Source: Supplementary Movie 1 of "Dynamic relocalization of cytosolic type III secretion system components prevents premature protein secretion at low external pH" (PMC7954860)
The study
The authors expose the gastrointestinal pathogen Yersinia enterocolitica to different external pH values, such as those met on the way through the stomach and intestine, and test survival, attachment to surfaces, and the state and activity of the type III secretion system, a needle-like machine that injects proteins into host cells.

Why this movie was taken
It belongs to the tests of how external pH affects the binding of whole bacteria to surfaces. Live Y. enterocolitica (exact strain not stated for this movie) were put on a glass cover slip in a flow cell at pH 7, and the buffer was exchanged for pH 4 medium during the recording. Single panel, phase contrast according to the description, greyscale, no fluorescent marker. One picture every 10 s for 10 min; the pH label is at top left and the clock (min:s) at top right. Scale bar 2 µm.

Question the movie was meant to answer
What, if anything, happens to the bacteria on the glass when the external pH is changed from 7 to 4?

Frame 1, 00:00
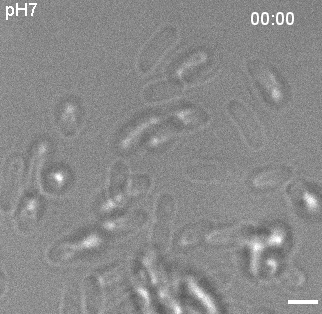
Yersinia enterocolitica is a Gram-negative gut pathogen whose rod-shaped cells meet a surface with their outer membrane, its lipopolysaccharide and any adhesins they are expressing. In other work, adhesins such as invasin and YadA anchor Yersinia to host cells, close enough for the needles of the type III secretion system to inject effector proteins. On bare glass there are no host receptors, so holding on probably depends on less specific forces, including surface charge and hydrophobic contacts, which protons can alter. The pH switch therefore asks whether acid like that met in the stomach loosens, strengthens or leaves unchanged the bacteria's grip; needles and injection cannot be seen here.

At pH 7 the population is a mix of single cells and small groups, and the flat rods that can be measured pole to pole are about 3 to 4 µm long. Many cells appear to lie flat along the glass, seen as thin, even outlines near focus. Others look tilted or raised, with bright cores and dark surrounds, and one compact bright spot inside a dark ring is probably a rod standing on its pole. Some cells overlap in clumps, so part of the population may be held by neighbours rather than glass. A single frame cannot show which cells are firmly bound, or whether any are swimming or wobbling.

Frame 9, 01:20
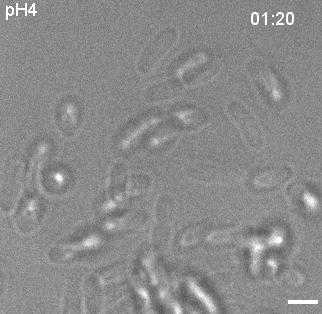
The bacteria keep their grip through the switch to acid. Every rod that can be followed, flat, tilted or apparently upright, holds the same place and orientation through the buffer exchange and about the first 30 s labelled pH 4, and none visibly detaches, swims off or arrives. This settles part of the earlier uncertainty: these cells, including the clumped ones, are bound well enough to withstand the exchange, and even the presumed upright rod stays put on what is probably a single polar contact.

Acid should protonate some of the phosphate and carboxylate groups on the lipopolysaccharide, as well as silanols on the glass. That would probably reduce the repulsion between two negatively charged surfaces, so there is no obvious reason for quick release, but unchanged positions cannot show whether binding became stronger. The rods also keep their size and outline, with no sign of lysis or collapse; the brief fading of the thinnest outlines around 00:50 fits a small focus shift.

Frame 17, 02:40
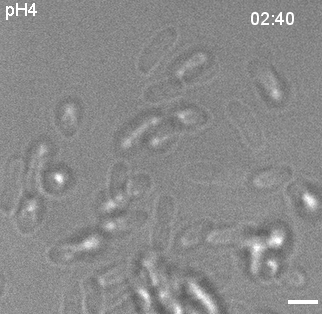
The bacteria stay attached as the acid exposure lengthens to nearly two minutes. No rod detaches or arrives, and none visibly creeps or pivots; even the tilted cells and the presumed upright one keep their poses. A gradual loss of grip would probably show first as these cells swinging around a weakened contact, so their stillness argues against slow loosening so far. A wide wobble would also catch the upright cell at a different place in each picture, even at one picture every 10 s, but it stays within a few hundredths of a micrometre. There is thus no sign of flagella driving the cells; in other work *Y. enterocolitica* represses flagella at host temperature (PMC10742451), but the temperature here is not given.

The rods also keep their size and outline, so the envelope has not visibly failed. In *E. coli*, mild acid shifts to about pH 5.5 lower cytoplasmic pH, followed in bulk measurements by recovery within minutes (PMC2851621); single-cell measurements instead found that *E. coli* and *Salmonella* stay acidified (PMC5686162). Which course *Yersinia* takes at pH 4 cannot be read here, because phase contrast reports neither internal pH nor viability: a dead, intact rod could remain stuck just as well. The faint outlines come and go with focus.

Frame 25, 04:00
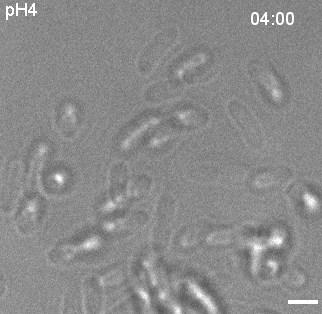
The bacteria still hold their places after roughly three minutes in acid. Flat, tilted and clumped rods keep their positions and poses, and none detaches, arrives or visibly changes size. The thin outlines of the flat cells, such as the long rod beside the central cluster, fade and sharpen reversibly, which fits small focus changes rather than envelope damage.

The timing adds something. Protons equilibrate with exposed groups on the cell surface and glass almost as soon as the buffer arrives, so any direct weakening of surface contacts should probably have shown by now. A later release would more likely need a slower cellular change, such as altered adhesins or envelope damage. Unchanged rod length says little about whether acid has stopped growth, because three minutes is only a small part of a *Yersinia* division cycle.

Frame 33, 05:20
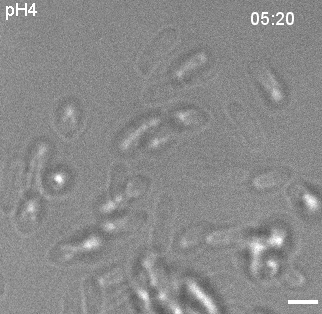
The bacteria remain fixed to the glass after about four and a half minutes in acid. Every traceable rod keeps its place and size, the presumed upright cell included, and none arrives or leaves. The flat rod beside the central cluster is only faintly outlined now, but the other flat rods have faded with it since about 04:10, so the field has probably drifted slightly out of focus rather than this one cell having detached or lysed. The branched clump's bright core has begun to change very slightly, which may be the same focus drift or a small tilt of its raised cells.

This extends the window in which slower cellular changes could have caused release, and none has shown. It also bears on the secretion system: if acid alters the needles or stops injection, loss of surface attachment is unlikely to be the reason, at least on glass. Binding to host cells through specific adhesins could respond differently, and these frames cannot show the state of the needles.

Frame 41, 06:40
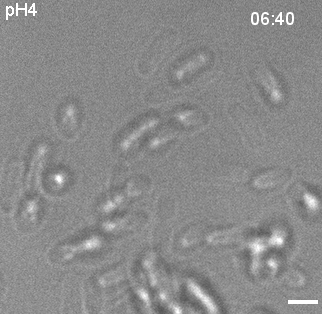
The bacteria stay bound after nearly six minutes in acid, with no visible change in place or cell size. The flat rod beside the central cluster grows fainter still over this interval and at times only its sides can be made out, but they lie where they did before. The other flat rods fade at the same pace, which supports focus drift over lysis or detachment of single cells.

The presumed upright cell stays put, so even a probably small contact is not giving way. The raised cells are not perfectly still, however. In the branched clump the junction brightens while the start of its lower arm dims; the core of one tilted rod in the overlapping group changes; and a dark arc from a cell mostly beyond the lower field edge grows. These cells may be tilting very slightly on their contacts, but with the focus also drifting the two cannot yet be separated. No new cell has landed, but few or no free bacteria may be left in the buffer. The movie therefore tests whether existing attachments last at pH 4, and says little about whether *Yersinia* can form new ones in acid.

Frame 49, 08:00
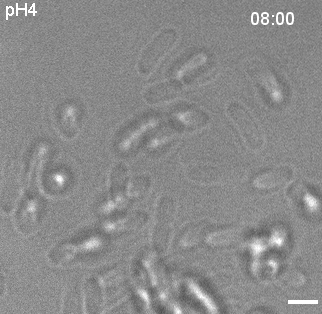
The bacteria remain attached after a little over seven minutes in acid. No rod visibly leaves or arrives, and the presumed upright cell still holds its place. The flat rods, including those that were nearly invisible at 06:40, regain closed, smooth outlines at their old positions at about 07:10. They sharpen together within 10 to 20 s across the field, which points to a shared focus change and shows that these cells were neither lost nor visibly ruptured.

The branched clump does not return with them: although the flat rods are again about as sharp as at the start, the base of its lower arm stays dimmer and its junction brighter. Smaller lasting changes remain in one tilted rod of the overlapping group, in the tilted cell below the central cells and in the cell at the lower edge. Raised cells have therefore probably shifted or tilted slightly, by about a twentieth of a micrometre where this can be measured, while staying bound.

The intact outlines give no sign of gross swelling, shrinkage or collapse, so the envelope probably still keeps the cell's shape at pH 4. In other work, *Y. enterocolitica* kept its viable count for 2 h at pH 4 without added urea, whereas at pH 2.5 it survived only when urea was supplied, implicating urease (PMC2806259). These cells are thus probably alive, though persistent attachment does not require active metabolism.

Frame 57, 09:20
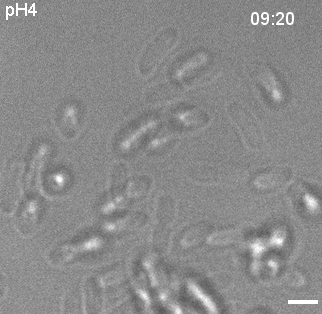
The bacteria keep their grip after about eight and a half minutes in acid. No rod visibly detaches, lands, pivots or changes length, including the presumed upright cell and the branched clump. The flat rods' outlines faded across the field from about 08:30 and partly returned at the same places by 09:20, so this is again focus rather than loss or lysis.

Such lasting attachment fits a cell held by many weak contacts at once. Individual bonds may break and re-form, but the rod leaves only if most fail together, so acid could weaken some contacts without moving a cell. The movie also tests the grip only against the pull of the flow, whose strength is not given and which may be small. The supported conclusion is therefore limited: acidification from pH 7 to 4 does not visibly release *Yersinia* already bound to glass within this time. Whether individual contacts became stronger or weaker remains open.

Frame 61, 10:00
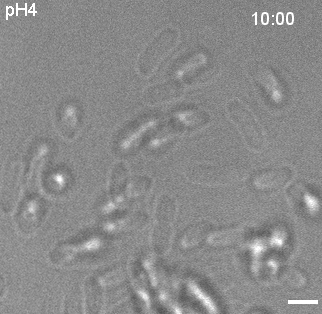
The bacteria end the movie essentially where they began, fixed to the glass, now after roughly nine minutes in acid. No rod visibly leaves, lands or turns in this last interval. The flat cells show clearer, closed outlines at their old places, so neither their hold nor their envelopes have visibly failed. The raised clump keeps the slightly altered arm it acquired earlier, so that small shift has neither reversed nor led to release.

The rods have not measurably lengthened over the movie: three flat ones measured 3.96, 3.90 and 2.91 µm at the start and measure 3.91, 3.88 and 2.93 µm now. A *Yersinia* cell growing quickly would probably have gained around a tenth of its length, which would have been clear here, so growth is slow or stopped. Acid need not be the cause, since growth at pH 7 was barely sampled and the nutrients in the buffer are not given; in other work *Y. enterocolitica* that are actively secreting also slow their division (PMC6753693).

For the pathogen, staying attached could mean that a brief acid exposure need not cost its place on a surface, leaving it positioned to resume other activities once pH rises. That is a guess: the movie does not return to pH 7, and it shows neither host-cell binding nor secretion.

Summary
Yersinia enterocolitica cells meet glass through an envelope that carries lipopolysaccharide, proteins and perhaps adhesins. Without host receptors, they are probably held by many weak charge and hydrophobic contacts. Acid could alter these contacts at once by protonating surface groups, or later through changes in adhesins or the envelope.

At 00:00, at pH 7, flat, tilted and clumped rods are present, with one cell probably standing on a pole. By 01:20, about 30 s after the label changes to pH 4, all traceable cells have kept their places through the exchange. The same cells remain at 02:40, 05:20, 08:00 and 10:00, after roughly nine minutes in acid.

No clear landing, release or lysis appears. Flat cells fade together from about 04:10 to 07:00 and sharpen together at 07:10 in the same places, so focus explains this better than loss. Between about 04:00 and 07:00 a few raised cells change slightly and do not change back, which is probably a very small tilt. Lasting outlines suggest that the envelope still holds the rod shape, but do not show that the cells are alive.

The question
Nothing obvious happens to the bacteria's attachment: cells already bound at pH 7 stay bound after the change to pH 4. For this field and time, the movie answers clearly. Apart from a shared drift of the field, the traceable rods keep their positions to within about 0.1 µm from 00:00 to 10:00, with no visible release between. In the companion movie of the reverse change, from pH 4 to 7, cells also stay in place.

For acid and binding in general, the answer is partial. The movie does not measure binding strength, test new attachment at pH 4, or follow cells back to pH 7. There is little pH 7 baseline, no constant-pH control here, and the flow force is unknown. It also shows nothing about needles, secretion or attachment to host cells.

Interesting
1. The presumed upright cell holds its place throughout, straying by only about 0.04 µm, so a small, possibly polar, contact may be enough to anchor a cell without visible wobble. Persistence is clear, but polar attachment is only probable. Interference reflection or TIRF imaging would map contacts, and stepped flow with adhesin or flagellar mutants would test their strength.

2. The measurable flat rods do not elongate: their lengths change by less than about 2%, where fast growth would probably add around a tenth. Growth is slow or paused, but whether acid is the reason is unknown. Viability at pH 4 held for 2 h in other work (PMC2806259), so arrest is likelier than death. Longer recordings at constant pH 7 and 4, with a pH reporter and viability dye, would decide.

3. The lower arm of the branched clump, a tilted rod in the overlapping group and a cell at the lower field edge change gradually, mostly between 04:00 and 07:00, and stay changed at 10:00. They do not recover when the flat cells refocus at 07:10, so small tilts of raised cells are likelier than focus alone. Raised cells in the companion movie, going from pH 4 to 7, show similar small changes, so acid is probably not the cause. Focus-locked z-stacks at shorter intervals, with a constant-pH control, would test this.

